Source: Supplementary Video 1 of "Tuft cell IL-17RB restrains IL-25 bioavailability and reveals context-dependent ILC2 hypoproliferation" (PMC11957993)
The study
The authors use mouse genetics, flow cytometry and live imaging to study how tuft cells, chemosensory cells of the small intestinal epithelium, control the cytokine IL-25, which acts on group 2 innate lymphoid cells.

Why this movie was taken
It is part of the calcium imaging of tuft cells in their native epithelium. Ileum from a Trpm5-Cre;R26-GCaMP6f mouse was opened and imaged ex vivo, en face, by confocal microscopy. GCaMP6f, a calcium sensor (brighter when cytosolic calcium rises), is expressed in TRPM5+ tuft cells; the display is in blue pseudocolour, with no colour scale given. Labels mark villus and lumen; the dotted line is the villus border. The two arrows are not explained, but probably point to tuft cells. Succinate is bath-applied (concentration not given for this movie). The methods give one frame per 0.631 s and a 12.1 µm optical section; playback is 10× real time. No scale bar or clock is seen in the image. The file ends with a plot of fluorescence (a.u.) against time (s), with a bar marking succinate.

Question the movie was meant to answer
Does GCaMP6f fluorescence in these cells change over the recording, and if so where, when and for how long?

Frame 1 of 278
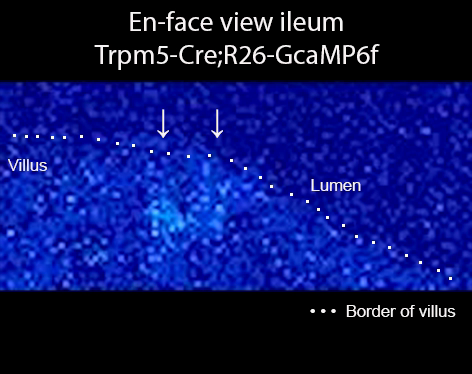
Tuft cells are rare chemosensory cells scattered among the absorptive and goblet cells of the villus epithelium, with an apical tuft of microvilli that samples the lumen. From other work, small intestinal tuft cells detect succinate, a metabolite made by some microbes and protists, through the receptor SUCNR1. G-protein and phospholipase C signalling then makes IP3, which releases calcium from the endoplasmic reticulum; that calcium opens TRPM5, letting sodium in and depolarizing the cell. Tuft cells also supply IL-25 to group 2 innate lymphoid cells in the lamina propria, whose IL-13 feeds back on the epithelium. The experiment probes the calcium step, asking whether cells still in their native epithelium respond to succinate, and how long the response lasts.

At this point the tuft cells appear to be near rest. GCaMP6f gives only two weak, diffuse patches below the arrows, a short way inside the villus border, with the left one somewhat brighter. They are probably two tuft cells with low cytosolic calcium, although the difference between them could equally reflect reporter level or depth in the optical section. The surrounding villus is slightly brighter than the lumen, probably from tissue autofluorescence or out-of-focus light. One frame cannot establish a stable baseline, and nothing yet marks succinate arrival.

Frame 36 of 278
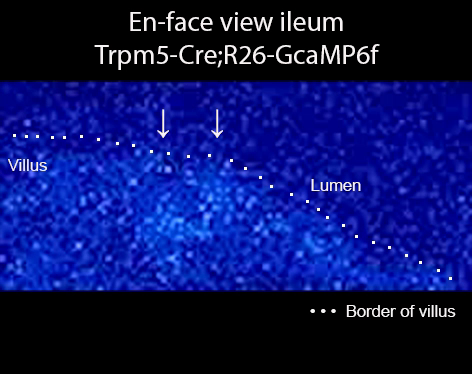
The left tuft cell fires two brief, weak calcium transients while the right cell stays at rest. GCaMP6f in the left cell starts slightly raised, climbs to a compact patch well inside the villus border, probably the cell body, falls away, then brightens in the same place to about the same level before fading again by the current frame. Each rise lasts several seconds and the two peaks are about 13 s apart, in the roughly 24 s covered. The right cell only flickers; it matches or slightly exceeds the left cell because the left dims, so a fixed difference in reporter level cannot explain the contrast noted at the start.

Both rises stand well clear of the flicker in the villus nearby, so a small release of stored calcium, quickly pumped back, explains them better than noise. Villus movement through the optical section could contribute, but it would have to brighten one cell and spare its neighbour. A faint signal further along the villus flank is too weak to call another tuft cell. With no succinate mark yet, these transients may be spontaneous, and neither cell shows the large, lasting rise expected of strong SUCNR1 signalling.

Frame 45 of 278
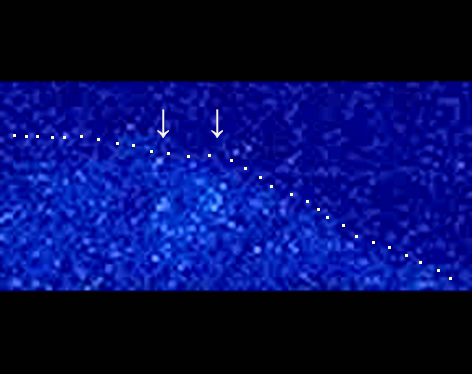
Both tuft cells rest, with no calcium transient in either. GCaMP6f in the left cell sinks to its lowest level so far after its second transient. The right cell brightens slightly for a moment and is dim again by the current frame; the few brighter spots that remain there are no larger than the flicker between neighbouring frames. The villus around them keeps a steady level, which argues against a shift in focus, but it cannot report calcium in other epithelial cells because only TRPM5+ cells carry the sensor.

This quiet stretch shows that the left cell's earlier transients were separate events rising from a low resting level, with calcium cleared after each one. Stored calcium has probably not been released on any large scale here, and the frames do not show whether succinate has reached the cells. Some successive movie frames repeat the same image, so a change seen in only two neighbouring frames may be a single measurement.

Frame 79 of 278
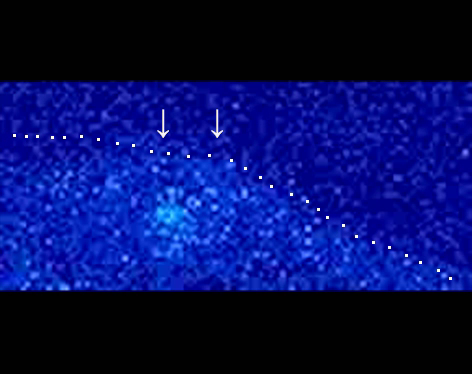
The two tuft cells fire one after the other, each with a brief calcium transient. GCaMP6f rises first across a cell-sized patch under the right arrow, stays up for about 7 s and fades to background. The left cell then brightens in steps, reaches its highest level so far shortly before the current frame, and is starting to dim. This is the first clear transient of the right cell and the third of the left.

A brief release of stored calcium followed by pumping back into the store would fit this pattern. The staggered timing suggests that each cell fires independently, although the frames cannot exclude one cell signalling to the other. Each patch stays in nearly the same place as its brightness changes, so sideways movement explains little; movement in depth could still contribute, but would have to favour first one cell and then the other. With no succinate mark, these could be spontaneous transients or early responses. The villus around them holds a steady background, but calcium in the other epithelial cells is not reported, as they lack the sensor.

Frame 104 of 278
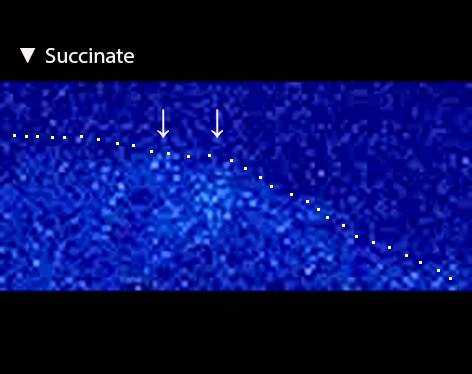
The right tuft cell fires its largest calcium transient so far, apparently before succinate arrives. As GCaMP6f in the left cell fades, the right cell brightens in two steps along an elongated body at right angles to the villus border, the shape and orientation expected of a tuft cell spanning the epithelium. Its rise is more than twice that of its earlier transient and somewhat above the left cell's best. The whole event lasts about 8 s and falls almost to background by the current frame, when the succinate mark is first seen.

If that mark gives the true start of application, this transient and all the earlier ones in both cells are spontaneous, not early succinate responses as I had allowed. Such activity could come from brief IP3-driven store release, with calcium quickly pumped back; an unseen luminal stimulus or handling of the tissue could also trigger it. Movement alone is a weaker explanation for so bright a rise, though it may sharpen the fall. The baseline is therefore active, and neither cell shows a clear succinate response yet.

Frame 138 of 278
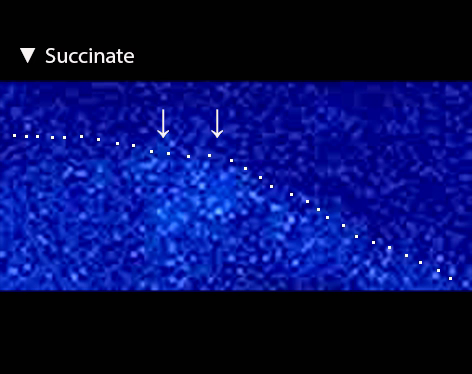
The left tuft cell fires another brief calcium transient about 10 s after the succinate mark appears, but neither cell has entered a sustained response. GCaMP6f stays low in the left cell at first, then rises sharply in a compact patch well inside the villus border, probably the cell body, and fades over about 5 s. The right cell afterwards brightens marginally for a few seconds while the left stays close to its resting level, and both are dim again in the current frame.

Succinate acting through SUCNR1 could have triggered the left cell's store release, but this transient is no larger or longer than the three it fired before the mark, so continuing spontaneous activity explains it equally well. The fall suggests that calcium is cleared from the cytosol within seconds, although slight tissue movement could contribute. The right cell's small rise is too close to the flicker to show that it has begun to respond. Succinate may still be diffusing through the bath and mucus, or these cells may need longer to respond; the frames cannot tell which.

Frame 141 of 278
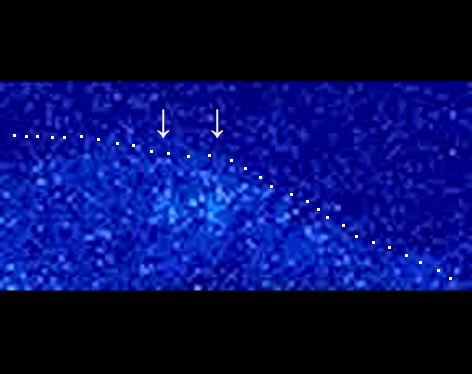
Both tuft cells still lack a sustained calcium rise, although the right cell may be starting one. GCaMP6f in the right cell brightens slightly in a small patch well inside the villus border, probably its cell body, and stays up to the current frame; a few brighter spots also appear in the left cell. These gains are far below the right cell's transient before the mark. Two of the intervening frames look the same, so the apparent persistence rests on very few independent measurements. Early store release through SUCNR1, another small spontaneous fluctuation, or noise would all fit.

The succinate mark disappears in the current frame. That could mean the end of application, but it could equally be a caption that was shown for a set time, so succinate may still be in the bath. The cells' calcium does not change abruptly as the mark goes, and this offers no evidence of washout.

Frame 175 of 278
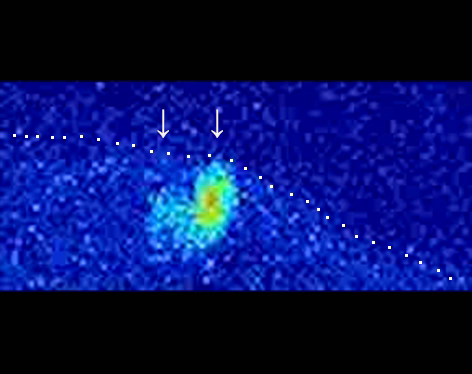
Both tuft cells enter a stronger calcium response, as expected if succinate has reached them, and the right cell goes on to a longer one. GCaMP6f begins to climb in the right cell, the left follows within seconds, and both reach a similar peak together. They then part: the left cell drops nearly to rest over about 6 s before settling at a modest raised level, while the right dips only partly and climbs through further peaks about 5–8 s apart. In the current frame it is close to its brightest so far, along its whole visible length up to the villus border. Some of the left cell's later signal may be light spilling from its neighbour.

Unlike its transient before the mark, which fell almost to background, the right cell's activity keeps returning from a raised level. SUCNR1 signalling could be driving repeated IP3-mediated store release against calcium pumping, with calcium entry possibly helping to sustain it; in tracheal tuft cells carrying the same sensor, luminal succinate also evokes calcium transients (PMC10396310). The shared onset fits a common stimulus, although movement into focus could contribute; the later divergence suggests each cell has its own dynamics. The villus background does not rise with the cells, which argues against a general change in light or focus but says nothing about neighbours without the sensor. Spontaneous activity is now a weaker explanation, but is not excluded without a vehicle control.

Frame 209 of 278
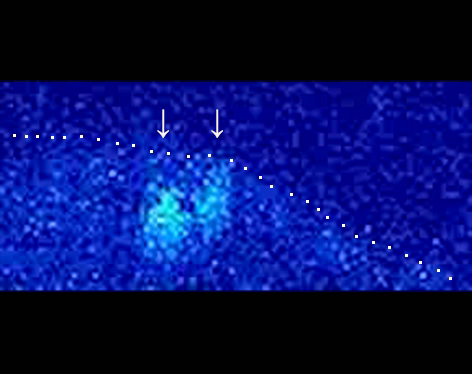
Both tuft cells reach their highest calcium levels so far, the right cell first and the left about 13 s later. GCaMP6f in the right cell surges, dips sharply for a second or two, recovers to a still higher level along most of the cell, then falls over about 15 s to a weak signal still above the surrounding epithelium. The left cell climbs through a series of peaks. The first coincides with the right cell's maximum, but the last and strongest comes when the right has already fallen far, and the left ends as the brighter of the two. A dim gap now separates them, so its signal is its own and not mainly the spill from its neighbour that I had allowed.

The right cell's plateau and decline suggest that calcium release or entry outlasted clearance for a while, before pumping gained the upper hand. Partial store depletion, SUCNR1 desensitization or falling succinate could each explain this. Bleaching or a shared focus shift cannot explain one cell falling as the other peaks. The short dip is different: both cells show it, so a slight movement of the villus may be enough. The different time courses point to independent calcium handling in each cell, even if succinate is the common trigger.

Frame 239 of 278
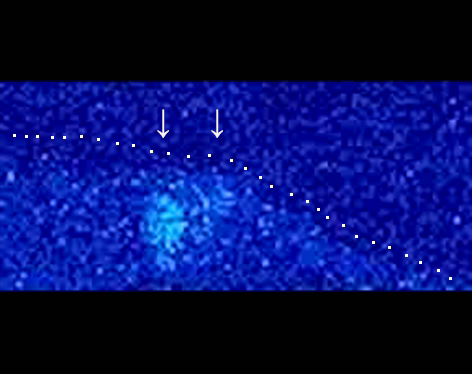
The two tuft cells recover at different rates: the right cell returns almost to resting calcium while the left fires again on its way down. GCaMP6f in the right cell holds weakly along its elongated body at first, then fades until it barely stands out from the surrounding epithelium. The left cell declines with two dips. The first is shared with the right cell, and both brighten again afterwards. The second comes about two-thirds of the way through and is followed by a quick rise in the left cell alone, which stays up for several seconds and is only slightly lower in the current frame.

In the right cell, pumping into the endoplasmic reticulum and out of the cell has probably overtaken release and entry. The left cell's late rise, with the right cell still fading, is best explained by a further round of IP3-driven store release. The shared first dip may instead be tissue movement: the villus flank draws back by about a quarter of a cell width over this stretch, so part of the dimming in both cells could be loss of focus. Falling succinate alone would not easily explain the different recoveries, unless the cells differ in sensitivity; differences in receptor desensitization or store refilling are possible too. The frames do not show whether succinate is still present.

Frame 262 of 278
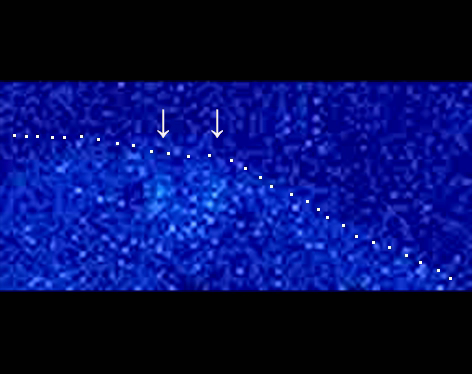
The left tuft cell now follows its neighbour back toward resting calcium, so the long response is ending in both cells. GCaMP6f in the left cell falls in two steps: it dims quickly, partly recovers and holds a weaker level for about 5 s, then drops to a faint patch no brighter than the right cell, which stays low throughout. Both now look much as they did between the early transients.

Calcium clearance has probably overtaken release and entry in the left cell too, only later. The brief hold on the way down could be one last small release of stored calcium, or movement. The sensor can lag a fall in calcium: in HEK cells GCaMP6f took about 9 s to halve after an ATP-evoked rise, longer than a faster variant did (PMC5138832). Here, however, the right cell's transient before the succinate mark fell almost to background in about 3 s, so a stepped decline over more than 10 s probably reflects the cell's calcium. The surrounding villus does not dim, which argues against a general loss of light. Receptor desensitization, store depletion and loss of succinate remain possible causes; only a second application after washout could help separate them.

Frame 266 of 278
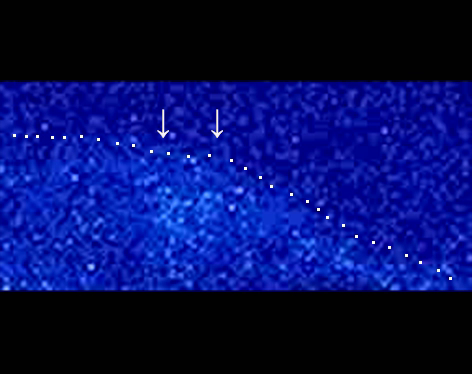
The two tuft cells stay near resting calcium, with no sign of a renewed response. GCaMP6f remains a weak, diffuse haze beneath the arrows; a few brighter spots in the left cell shortly before the current frame last for a single image, so they do not show another round of store release. Two successive frames again look identical, leaving only a few independent measurements.

The left cell's faint patch seems to change place and merge with its neighbour, but at this brightness its position wanders by a similar amount in earlier resting stretches, so noise explains it and it says little about villus movement. Low signal in both cells fits clearance balancing a small resting leak, but cannot show whether their stores have refilled or whether they could respond to succinate again.

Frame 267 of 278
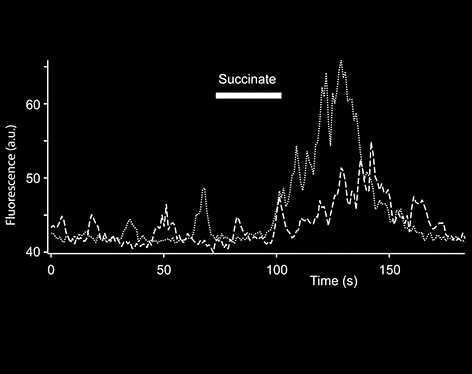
The plotted traces replace the tissue view and summarise what the two tuft cells did: brief, isolated calcium transients gave way to a larger, repeatedly peaking response that outlasted the succinate bar. The traces are unlabelled, but their timing matches dotted to the right cell and dashed to the left. The right cell's early transients reach about 44 and 48 units from a baseline near 42; after succinate it peaks near 66. The left cell goes from at most 46 to about 55, and its transient during the bar is no larger than earlier ones, so was probably spontaneous.

Both cells rise together only near 100 s, late in the 73–102 s bar, probably because of slow delivery or signalling. The mark beside the tissue went off about 5 s before the bar ends, so the exact end of application is uncertain. The left cell falls back to baseline near 107 s before climbing again, while the right stays raised. They then reach separate maxima, right near 129 s and left near 142 s. The right recovers by about 165 s; the left nearly recovers, rises again near 161–166 s, and settles by about 175 s. This fits a common stimulus with separate store release and clearance in each cell. The time axis gives about 0.69 s per movie frame. Two cells without a vehicle control still cannot prove that SUCNR1 caused the response.

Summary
Tuft cells sense luminal succinate; from other work, SUCNR1 signalling releases stored calcium through IP3, and TRPM5 then depolarizes the cell. GCaMP6f reports only the calcium step here. Using the plotted time axis, both marked cells start near rest but not silent: before succinate, the left cell fires small transients near 5, 18 and 51 s, and the right near 35 s and, more strongly, 68 s. Succinate is marked from about 73 to 102 s. After one more small left-cell transient near 83 s, both cells rise together from about 97 s. The left then drops back to baseline near 107 s before climbing again, while the right stays raised and climbs through repeated peaks to its maximum near 129 s, recovering by about 165 s. The left responds more weakly, peaks near 142 s, rises once more near 161–166 s, and recovers by about 175 s. Repeated store release opposed by pumping, perhaps with calcium entry, probably shaped this response. The surrounding villus keeps a fairly steady background, but its cells lack the sensor, so the movie cannot say whether their calcium changed.

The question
GCaMP6f fluorescence does change, in the two marked tuft cells: brief transients lasting several seconds come first, then a larger response of roughly 65–80 s that begins late in the succinate bar and mostly follows it. The movie answers where, when and how long clearly for these two cells, with some uncertainty from noise and slow villus movement. Frames 79 and 104 bracket the large pre-succinate transient, frame 141 catches the probable onset, frames 175–239 show the main response and staggered recovery, and the plot from frame 267 gives the timing. Whether succinate caused it through SUCNR1 is answered only partly: timing and size support it, and tracheal tuft cells respond to succinate through this receptor (PMC10396310), but vehicle and receptor controls are absent here.

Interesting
Both cells fire before succinate. Tuft cells may have resting calcium activity, perhaps with low-level signalling output. I am confident that the 68 s transient is real and fairly confident of the small ones, which stand clear of the tissue flicker and occur in one cell at a time. Motion-corrected imaging with a calcium-insensitive reference, in Sucnr1- or Trpm5-deficient tissue, would test this.

The right cell's rising response has peaks about 5–8 s apart, suggesting oscillatory store release rather than one discharge. Confidence is moderate, because villus movement could add peaks or dips; the sharp dip near 124 s is seen in both cells. Blocking IP3 receptors or store refilling, and separately removing external calcium, would distinguish release from entry.

The cells rise together near 100 s and share a peak near 129 s, yet the left reaches its maximum and recovers later. A common stimulus with different receptor or store properties is likeliest; coupling or light spill could explain shared peaks. In the trachea, succinate-activated tuft cells release acetylcholine, which can raise calcium in tuft cells themselves (PMC10396310), so that is one candidate. Confidence is low with two cells. Many pairs at different distances, local succinate delivery, muscarinic antagonists and junction blockers would separate these.

